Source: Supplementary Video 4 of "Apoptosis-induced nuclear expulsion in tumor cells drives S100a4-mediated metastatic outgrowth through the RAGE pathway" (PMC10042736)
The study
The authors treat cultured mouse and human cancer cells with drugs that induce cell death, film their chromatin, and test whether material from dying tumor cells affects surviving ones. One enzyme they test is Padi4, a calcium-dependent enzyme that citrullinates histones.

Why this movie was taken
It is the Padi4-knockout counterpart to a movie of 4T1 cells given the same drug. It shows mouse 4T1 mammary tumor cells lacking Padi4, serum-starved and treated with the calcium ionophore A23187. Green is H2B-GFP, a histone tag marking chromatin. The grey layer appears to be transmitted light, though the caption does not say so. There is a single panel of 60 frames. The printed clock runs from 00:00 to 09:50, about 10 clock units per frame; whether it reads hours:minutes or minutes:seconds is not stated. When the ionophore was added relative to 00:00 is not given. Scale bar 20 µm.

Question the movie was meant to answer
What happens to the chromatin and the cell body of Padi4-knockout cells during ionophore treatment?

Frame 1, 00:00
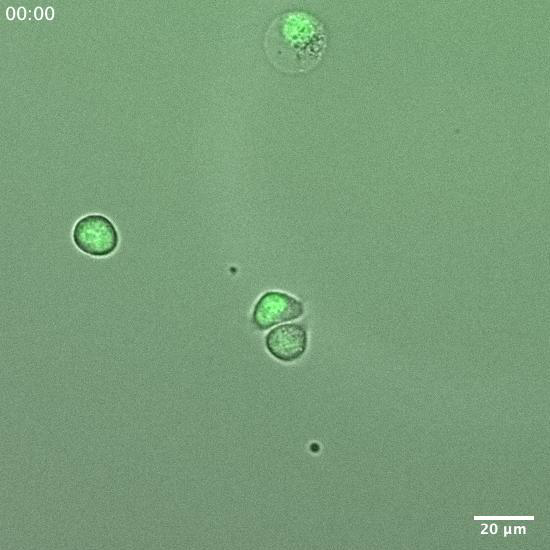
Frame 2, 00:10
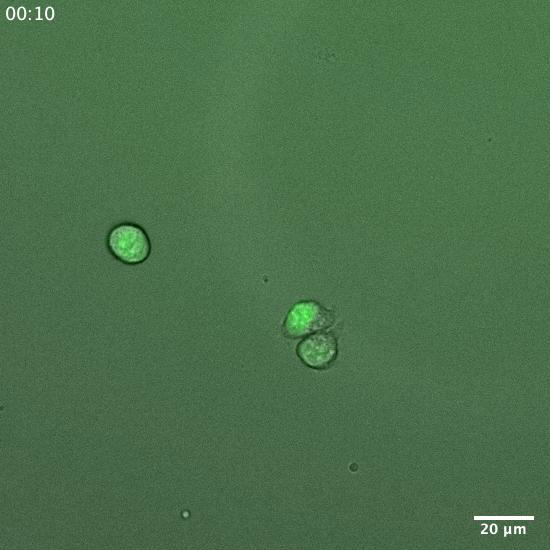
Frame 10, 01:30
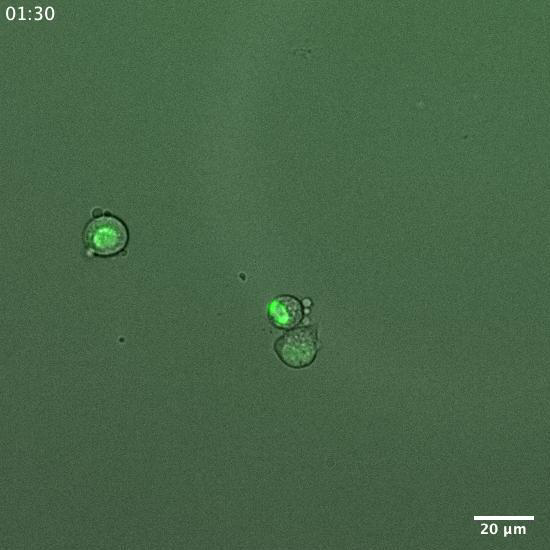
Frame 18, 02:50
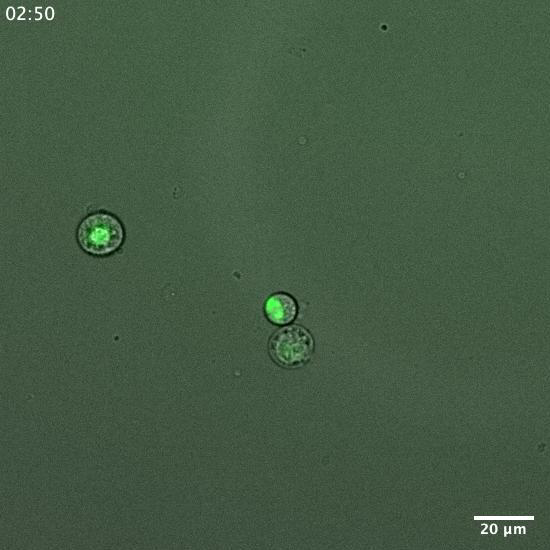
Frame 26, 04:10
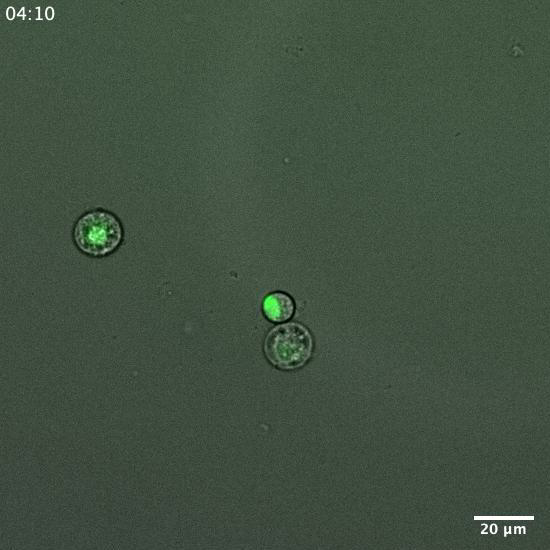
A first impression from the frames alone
The nucleus is squeezed almost out as a smooth ball, then drawn back. Seen: at 00:30 the H2B-GFP forms a smooth, sharply edged ball of about 9 µm at one edge of a collapsed, blebbing cytoplasm. By 01:20 nucleus and cytoplasm again share one round body. Known from the notes: later work reports that tumor-cell nuclear expulsion depends on Padi4. Inference: mechanical pushing of the nucleus may not need Padi4, while completing the exit or unravelling afterwards may. The knockout would then show an arrested step rather than no expulsion. One cell only, and this is a projection, so the ball may never have left the plasma membrane.

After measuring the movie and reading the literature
Nucleus briefly bulges aside during probable death blebbing
In one dying tumor cell lacking Padi4 the nucleus briefly sits as a ball beside a cluster of blebs and then rejoins a rounded cell body; one Padi4-normal cell given a different drug did the same before its chromatin swelled, so this is more likely ordinary death blebbing than a stalled expulsion.

Missing first: the matched control, wild-type cells with ionophore, showed no nuclear ball in the cells viewed, and no movie blocks contraction or marks the membrane. The mechanism is therefore untested.

What is seen. In one knockout cell the off-centre nucleus becomes a smooth fluorescent ball with its own rim beside a heap of blebs at 00:30. By 01:20 one round outline holds both. It moved about 5 um away from the neighbouring cell and 3 um back a frame later. Chromatin signal was conserved and its area did not grow up to frame 20. A small green bud leaves this nucleus near the end of the movie, seen by eye only.

What it means. The first reader proposed an arrested expulsion, with Padi4 needed to complete the exit. Two results argue against this. One wild-type Raptinal cell made the same shape, returned to one body, and only then swelled, its chromatin area rising from 75 to 146 um2. And in one of four knockout Raptinal cells the ball and its blebs ended apart, so separation does not obviously require Padi4. The reading is only modestly secured: return was clear in 2 of 4 knockout and 1 of 2 wild-type Raptinal cells, cells picked by eye. The wild-type swelling is just 1.24 times the starting area, and its integrated signal fell and recovered, so saturation or thresholding contributes. Rates cannot be compared, and the test named by the first reader, equal reversal in wild type, is neither passed nor failed.

The simplest explanation is a blebbing burst that leaves an eccentric nucleus at one pole and then relaxes. The left cell of this movie blebs and re-rounds without a nuclear ball. Contraction driven by ROCK and myosin is established in apoptosis generally. 'Apoptotic' is judged by shape here: Fig. 1c shows little caspase-3 cleavage with ionophore in wild type.

The paper. Fig. 1e shows a wild-type cell in this shape as 'apoptotic body formation'; knockout chromatin shrinks in ED Fig. 2, as here. The return was not found in the passages, figures and tables opened; Fig. 2 onward was not opened, apart from ED Figs. 1-3.

Verdict: a real event in one cell, most likely an ordinary stage of cell death. What remains is an order of events seen in one wild-type cell.

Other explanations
1. Arrested Padi4-dependent expulsion (first reader), about 10%. For: outward move and return in a knockout; 0 wild-type ionophore cells seen reversing. Against: 1 of 2 followed wild-type Raptinal cells reversed before swelling; 1 of 4 followed KO Raptinal cells ended with ball and blebs apart, so separation does not obviously need Padi4; expulsion in the paper means chromatin area growth, absent here to frame 20.
2. Rolling or projection: nucleus stays put and cytoplasm shrinks or turns around it, about 12%. For: single plane, one-frame excursion. Against: 5.3 um shift relative to the neighbour and separate rims.
3. True exit through the membrane and recapture, about 2%. For: sharp separate ball. Against: continuous dark rim, conserved GFP, later single smooth outline.
4. Drift, bleaching or display artefact, about 1%. Background falls 36 to 21 grey levels but integrated nuclear GFP stays 32-38k from frame 2 to 20.

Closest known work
PMC10042736 (source, opened): same shape in a wild-type cell, labelled apoptotic body formation; return not described in passages read. PMC8508646 (opened, passages): review; ROCK cleavage drives apoptotic myosin and blebbing, contractility helps break nuclei, and fly apoptotic nuclei are moved along actomyosin; no nucleus bulging out and back in a single tumor cell in passages read. PMC12317086 (opened, passages): later proteomics of expelled nuclei; nothing on reversal found. Abstract only: PMC8087448 (ROCK1 cleavage needed for blebbing), PMC6414319 (bleb retraction), PMC12401683 (disassembly versus secondary necrosis). Left as new: only the order ball, re-rounding, chromatin swelling, in 1 wild-type cell.

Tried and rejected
Drift: rejected by measuring against the neighbour. Bleaching or loss: rejected, integrated GFP constant to frame 20. Pair area (353-430 um2 for frames 2-5) cannot show cytoplasmic collapse because the cells touch. Wild-type track lost after frame 35 and rows discarded; frames 40-50 read by eye; masks merged at frames 7-9, so the 12.6 um offset is not used. Navitoclax movies not informative. Dropped from my first version: 'expels hours later', 'doubling' as proof of expulsion, the statement that wild-type cells in general reverse, and the idea of a changed death mode in KO ionophore cells (2 of 4 blebbing in one field, too few).

